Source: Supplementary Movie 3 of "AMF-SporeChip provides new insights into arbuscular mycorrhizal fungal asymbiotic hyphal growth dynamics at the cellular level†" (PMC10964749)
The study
The authors built a transparent PDMS-on-glass microfluidic device that traps spores of arbuscular mycorrhizal fungi in shallow, liquid-filled channels containing micron-sized obstacles. They film spores and any hyphae growing without a host plant, comparing several strains.

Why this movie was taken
It is part of the on-chip germination assay, here with Rhizophagus intraradices MUCL 49410. Spores came from cultures on transformed chicory roots, were cut out with short pieces of hypha attached, and were flushed into the device in liquid medium without sucrose; root-culture debris can be carried in with them. The outlined shapes at the right edge match the device's "Pac-Man" obstacles. Single panel, phase contrast, no stain or fluorescent marker. One image every 20 min for 78 h; the printed clock is hh:mm:ss. Scale bar 100 µm.

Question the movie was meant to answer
What do the spores and their attached hyphal remnants do over time in the channel, and if anything grows, where does it start and what form does it take?

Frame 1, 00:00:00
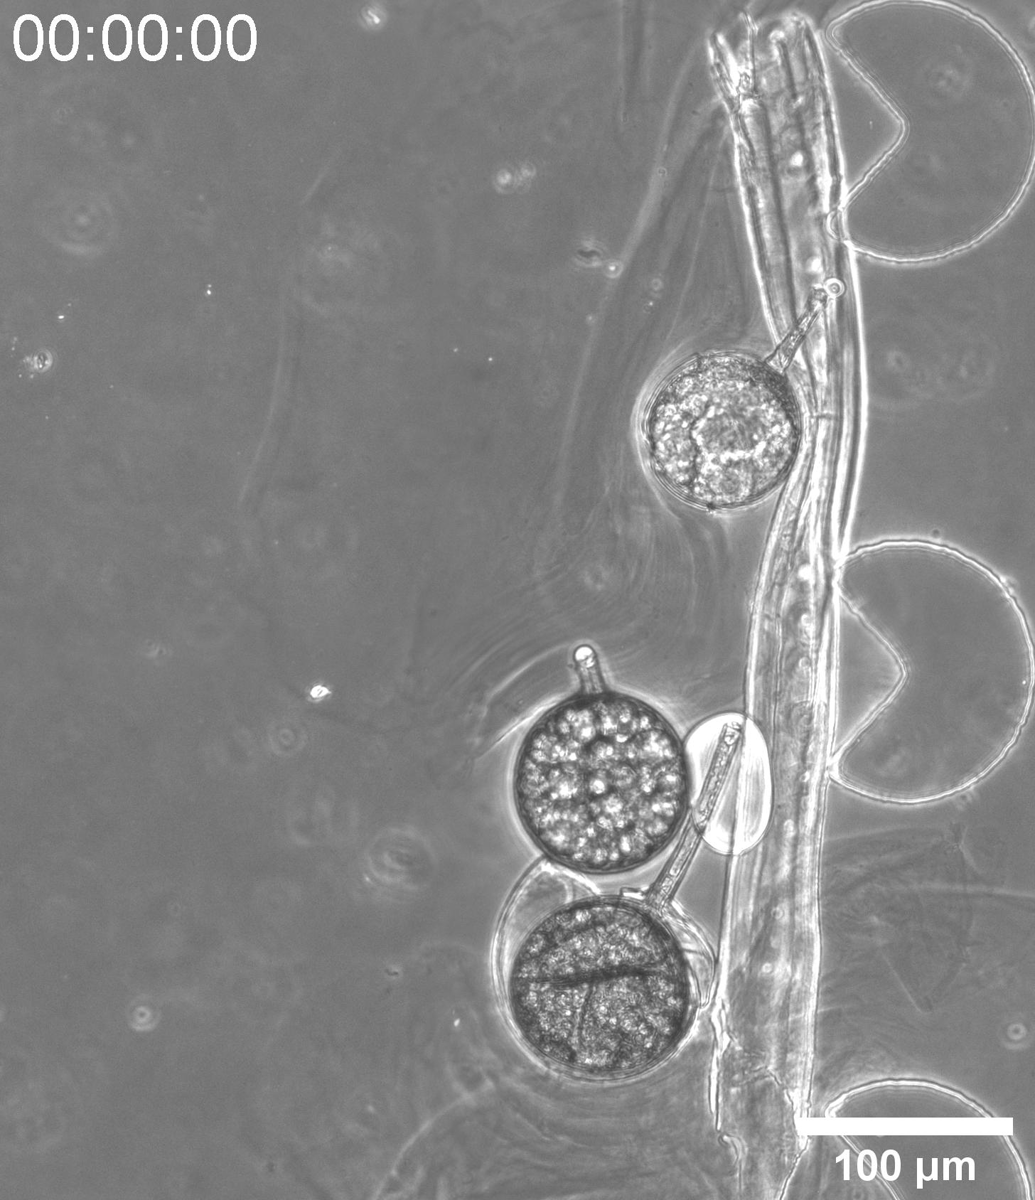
The system is three spores of *Rhizophagus intraradices*, an arbuscular mycorrhizal fungus that depends on a plant root to complete its life cycle. Each spore is one large, thick-walled cell, known from other work to hold many nuclei and a store of lipid. The stub on each is its subtending hypha, the stalk through which the parent mycelium filled it, cut during harvest. With no host and no sucrose, any growth must draw mainly on stored lipid and glycogen. In *Rhizophagus*, germ tubes commonly emerge through this old stalk, so the movie tests whether these spores wake and whether the remnants serve as the exit.

At time zero nothing has visibly germinated: no slender new hypha leaves any spore or stalk. The spores are about 70 to 85 µm across but differ inside. The middle one is packed with coarse refractile globules, probably lipid; its stalk is only about 20 µm long with a bright, rounded tip, perhaps a sealed end. The lowest has finer granules, dark lines that may be wall folds or cracks, and a roughly 90 µm stalk still holding granular material. The uppermost has a paler, uneven interior, so its viability is uncertain, and a round bead already sits at the cut end of its stalk, probably a droplet of leaked contents or oil. The long fibrous strand beside them is probably carried-in root debris.

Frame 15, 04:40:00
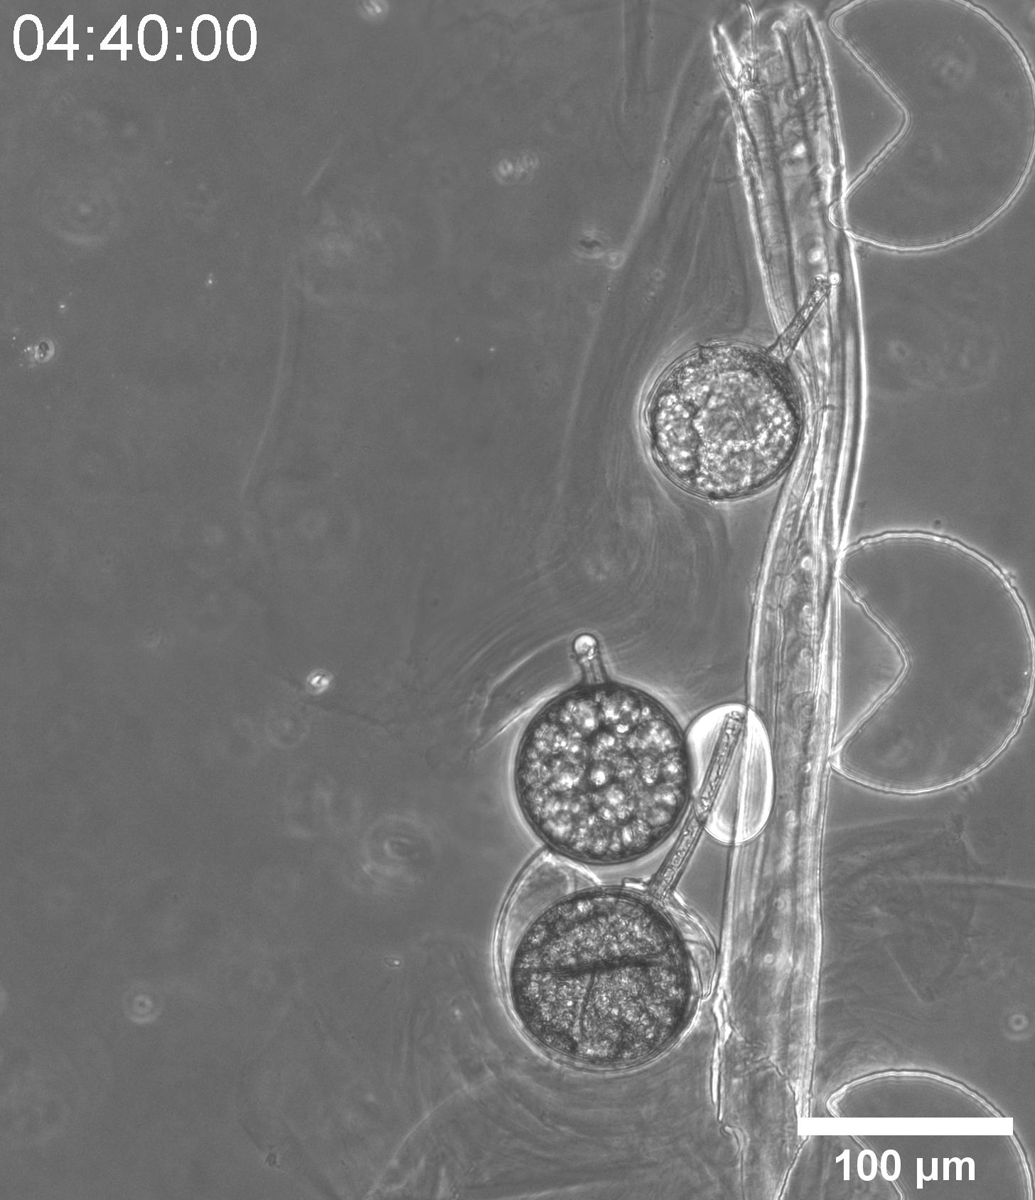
The middle spore shows the first faint sign of waking, though nothing has germinated in the first 4 h 40 min. The rounded end of its cut stalk widens slowly, from about 10 to 11.5 µm, while the stalk just behind it stays at 9 µm. A swelling limited to this cap is probably water entering, or new wall being added, at the future exit; a slow optical change is less likely because the neighbouring stalk wall does not follow it. No new hypha leaves any spore wall or cut stalk, and the long stalk of the lowest spore keeps its length. The whole field, posts included, shifts together, so the spores have not moved on their own.

The stores look unspent: the middle spore keeps its coarse globules and its diameter, and the lowest its fine granules and dark lines. The small differences in texture, including in the paler uppermost spore, are not evidence of lipid being used.

An otherwise quiet start does not mean the other two spores are dead. In related fungi, germination usually takes days, during which a spore can rehydrate and restart metabolism without changing shape. They may be in such a lag, but dormant or inviable spores would look the same so far.

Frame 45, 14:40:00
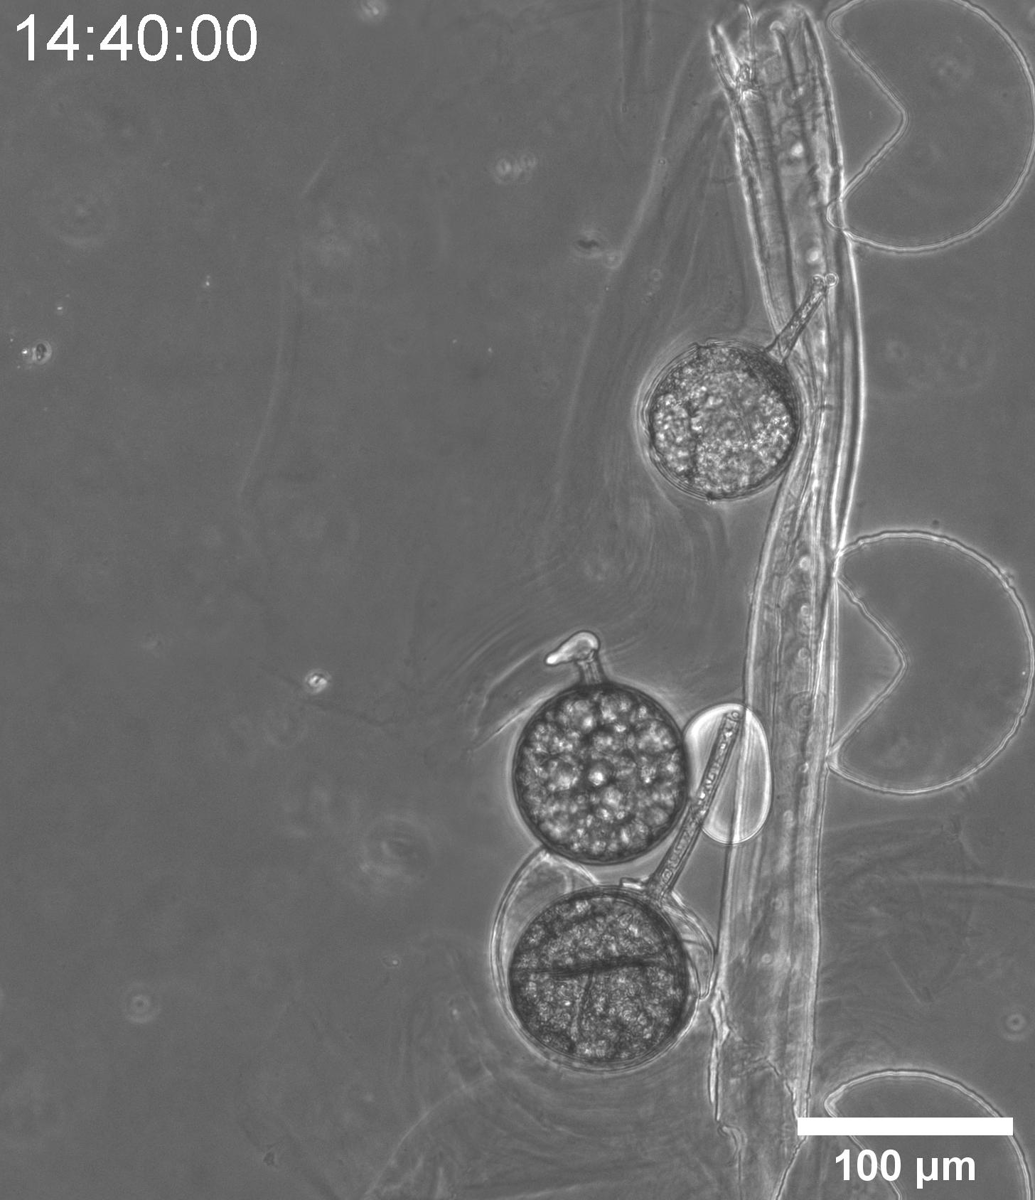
The middle spore has begun to germinate, and it uses its old stalk as the exit. The rounded end of its subtending hypha goes on swelling, to about 12.5 µm at 8 h while the stalk behind stays at 9 µm, then bulges to one side from about 8 h 20 min. By 14 h 40 min it has become a tapered outgrowth roughly 20 µm long, bent sharply away from the root debris. That averages only a few µm per hour. The bright tip I called a possible sealed end now looks more like a living apex, or a seal behind which the cytoplasm survived.

This order, slow rounding and then growth confined to one narrowing point, suggests a switch from swelling to polarized tip extension, probably with turgor stretching newly delivered wall. The spore's coarse globules remain abundant, so any reserve spent so far is too small to see.

Neither other spore shows an outgrowth. The uppermost spore's pale central patch has given way to a more even, finer texture, which could be rearranging contents or focus.

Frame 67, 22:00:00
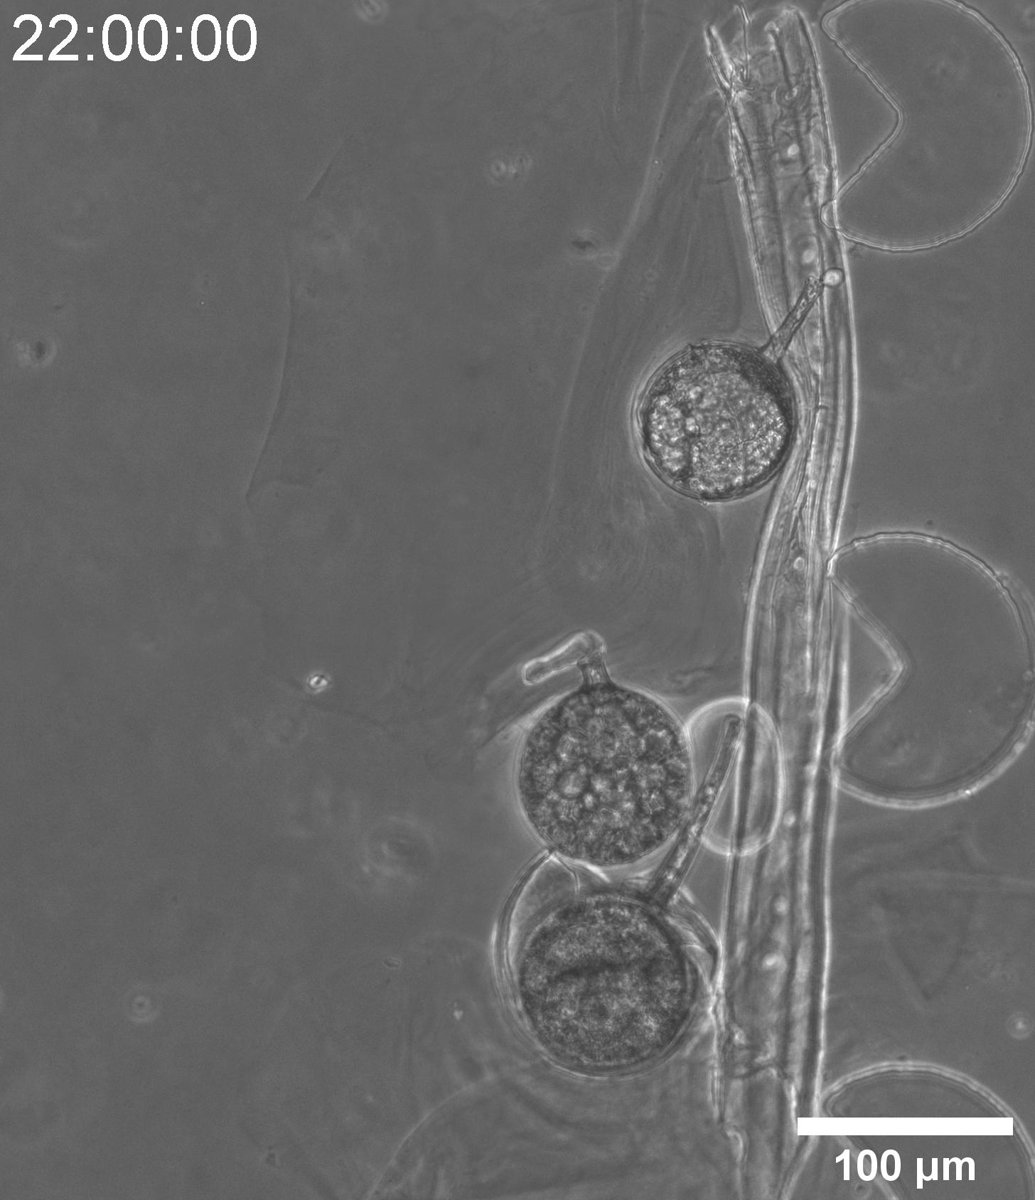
The middle spore's germ tube extends, then stalls. From about 20 µm it reaches roughly 35 µm by about 18 h, at 3 to 5 µm per hour, then gains little by 22 h as its pointed apex becomes blunt. It keeps one direction and a fairly even width, as expected when a hypha adds wall mainly at its tip. The rounding is already present at 18 to 19 h while the outline is still fairly sharp, so it probably means that wall delivery has become less focused at the apex, a pause or arrest. A marked loss of focus from about 19 h 40 min then makes the tube look broader than it is and dulls both lower spores' contents, so it cannot show that lipid is being spent.

The uppermost spore shows no sign of waking. The bright bead at the cut end of its stalk looks larger at 22 h, but the bead has been there since time zero and its apparent size follows the focus; a droplet fits better than a living apex. The lowest spore remains ungerminated.

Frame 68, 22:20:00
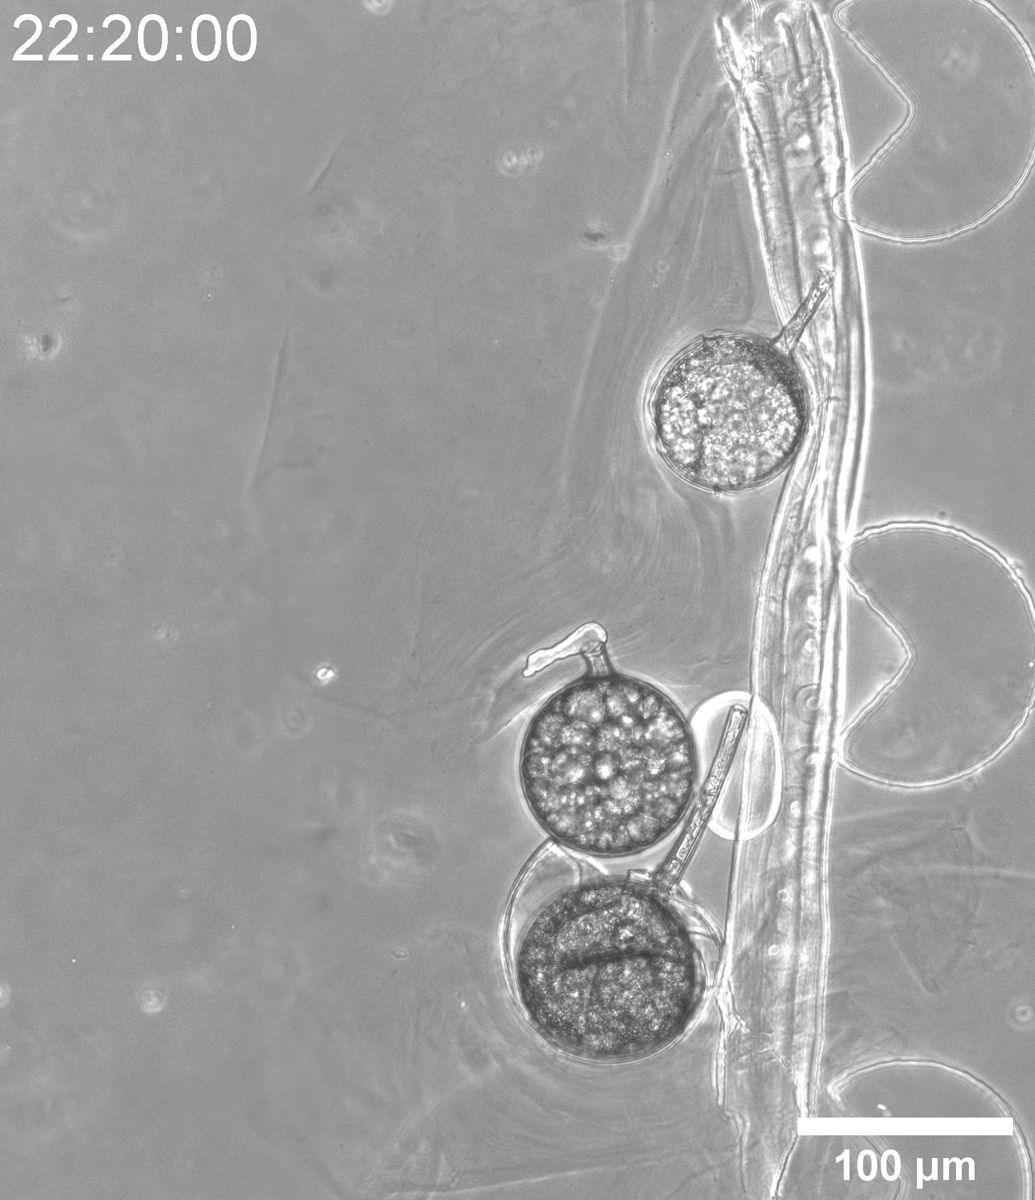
The germinating middle spore still holds most of its reserve. With the focus sharper, its coarse globules, probably lipid, again pack the whole interior, so their dulling by 22 h was optical. Because the refocus changes every outline at once, few differences over these 20 minutes can be called biological.

The middle spore's germ tube keeps its course and is about 5 µm longer than at its last sharp view, with a small, narrow nub projecting from its blunt end. Tip growth is probably resuming there through a narrower apex, after a pause that left the older part of the tube broad.

The bead at the uppermost spore's cut stalk shrinks to a faint remnant with the refocus. A living apex would not withdraw and reappear with focus, so the bead says nothing for germination, and this spore's viability stays open.

The lowest spore remains ungerminated, its stalk unchanged in length and still granular to near its blunt end.

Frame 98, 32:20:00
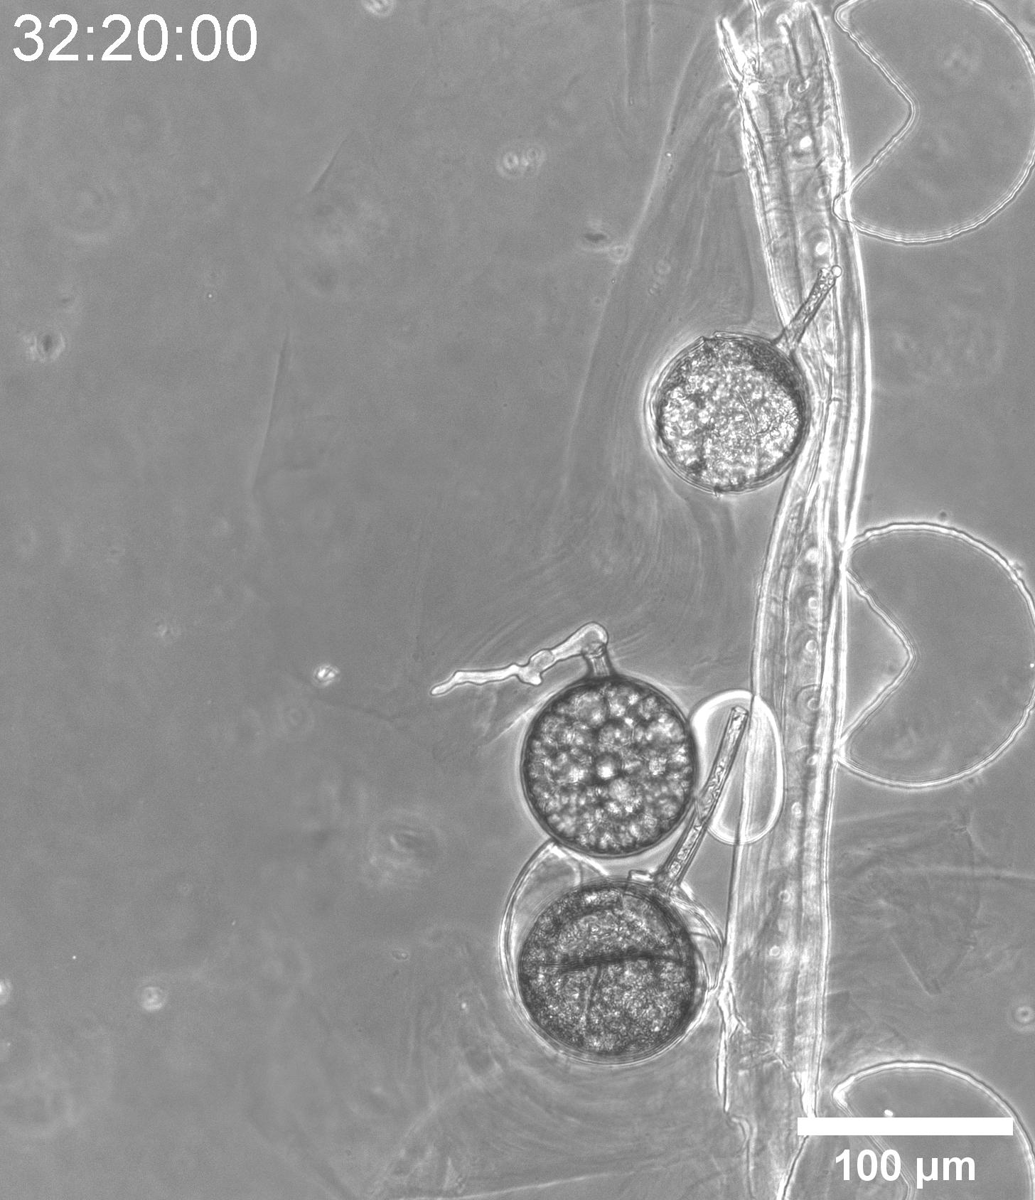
The middle spore's germ tube pauses, reorganizes its apex, and then grows on as a thinner hypha. The nub seen at 22 h 20 min lengthens only slightly before swelling into a bulb by 24 h 20 min, so that restart was not sustained. The bulb becomes lobed and by about 26 h 20 min is clearly forked. From about 27 h one lobe elongates at roughly 6 to 8 µm per hour, taking the tube from about 40 to 80 µm, while the other remains a short stub. Probably the apical machinery that delivers wall material lost its focus, split between two sites, and was re-established at one, which also explains why the new hypha is about half as wide.

The spore's globules remain abundant, so this growth has cost little visible reserve.

The small bead at the uppermost spore's cut stalk is still there without elongating, so it is not germination. The lowest spore stays ungerminated.

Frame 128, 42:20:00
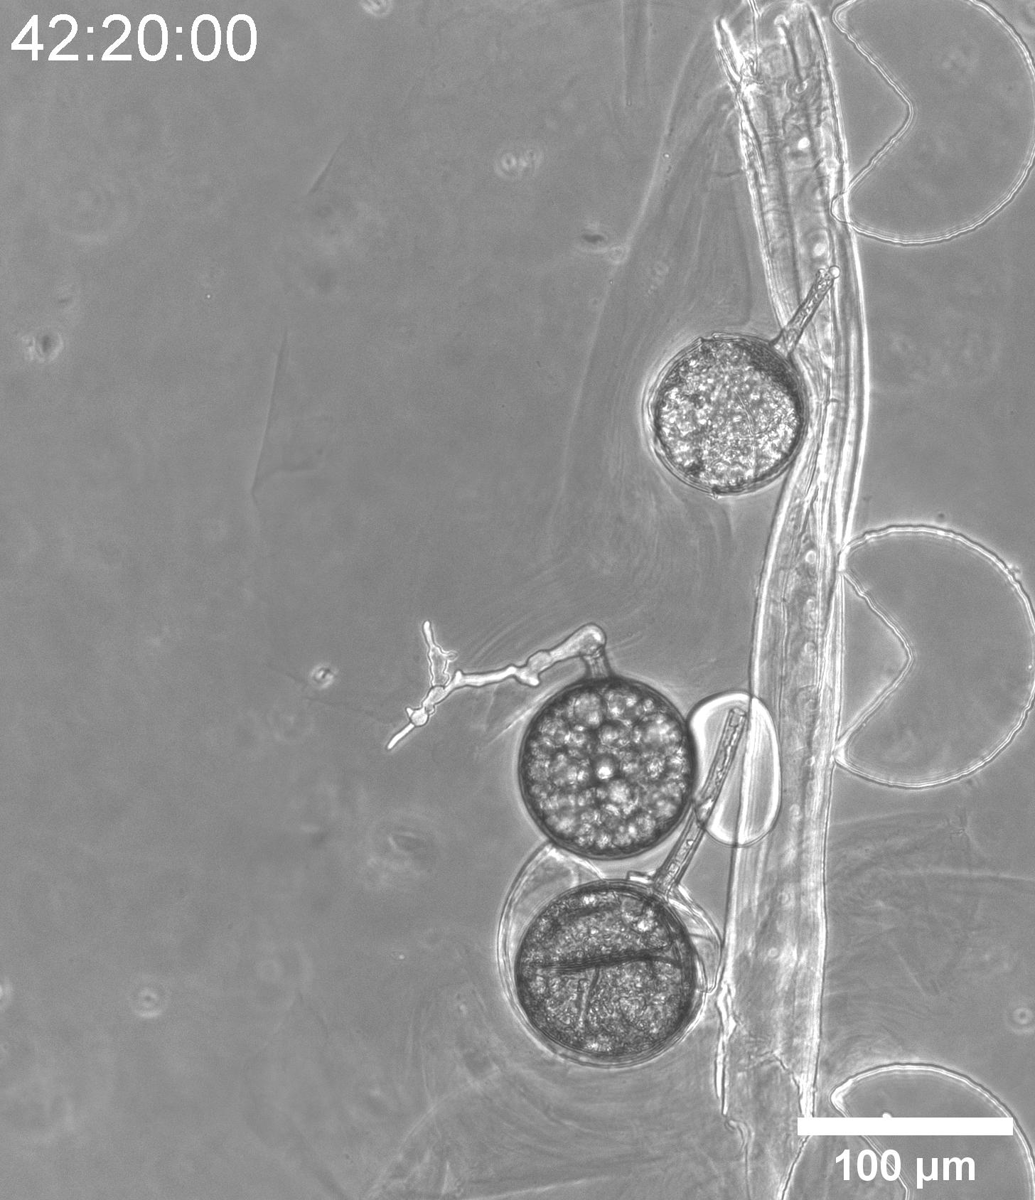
The middle spore's germ tube repeats its stall-and-restart cycle, this time ending with two growing arms. The apex stalls for nearly three hours from about 33 h 40 min. A side bud then emerges about 15 µm behind it, visible by 36 h 20 min, and only afterwards, from 37 h 20 min, does the apex turn aside and round into a swelling. A new site arising behind a stalled tip suggests that vesicles carrying wall material, no longer concentrated at the apex, helped establish it, though contact with a channel surface could also have disturbed the tip.

The bud becomes a broad, irregular branch about 30 µm long. From about 41 h its end divides into a slender hypha and a short lobe facing the root debris. After 40 h 40 min the swollen apex also restarts, sending out a thin hypha at roughly 10 µm per hour, the fastest growth so far. Branching lets the fungus explore several directions, while the spore's still abundant globules show no obvious depletion.

In the lowest spore, bright round droplets appear beneath the stalk from about 33 h and give way by 41 h 40 min to one irregular bright body, as the material in the stalk shifts. Lipid may be coalescing or being displaced, but neither this spore nor the uppermost has germinated.

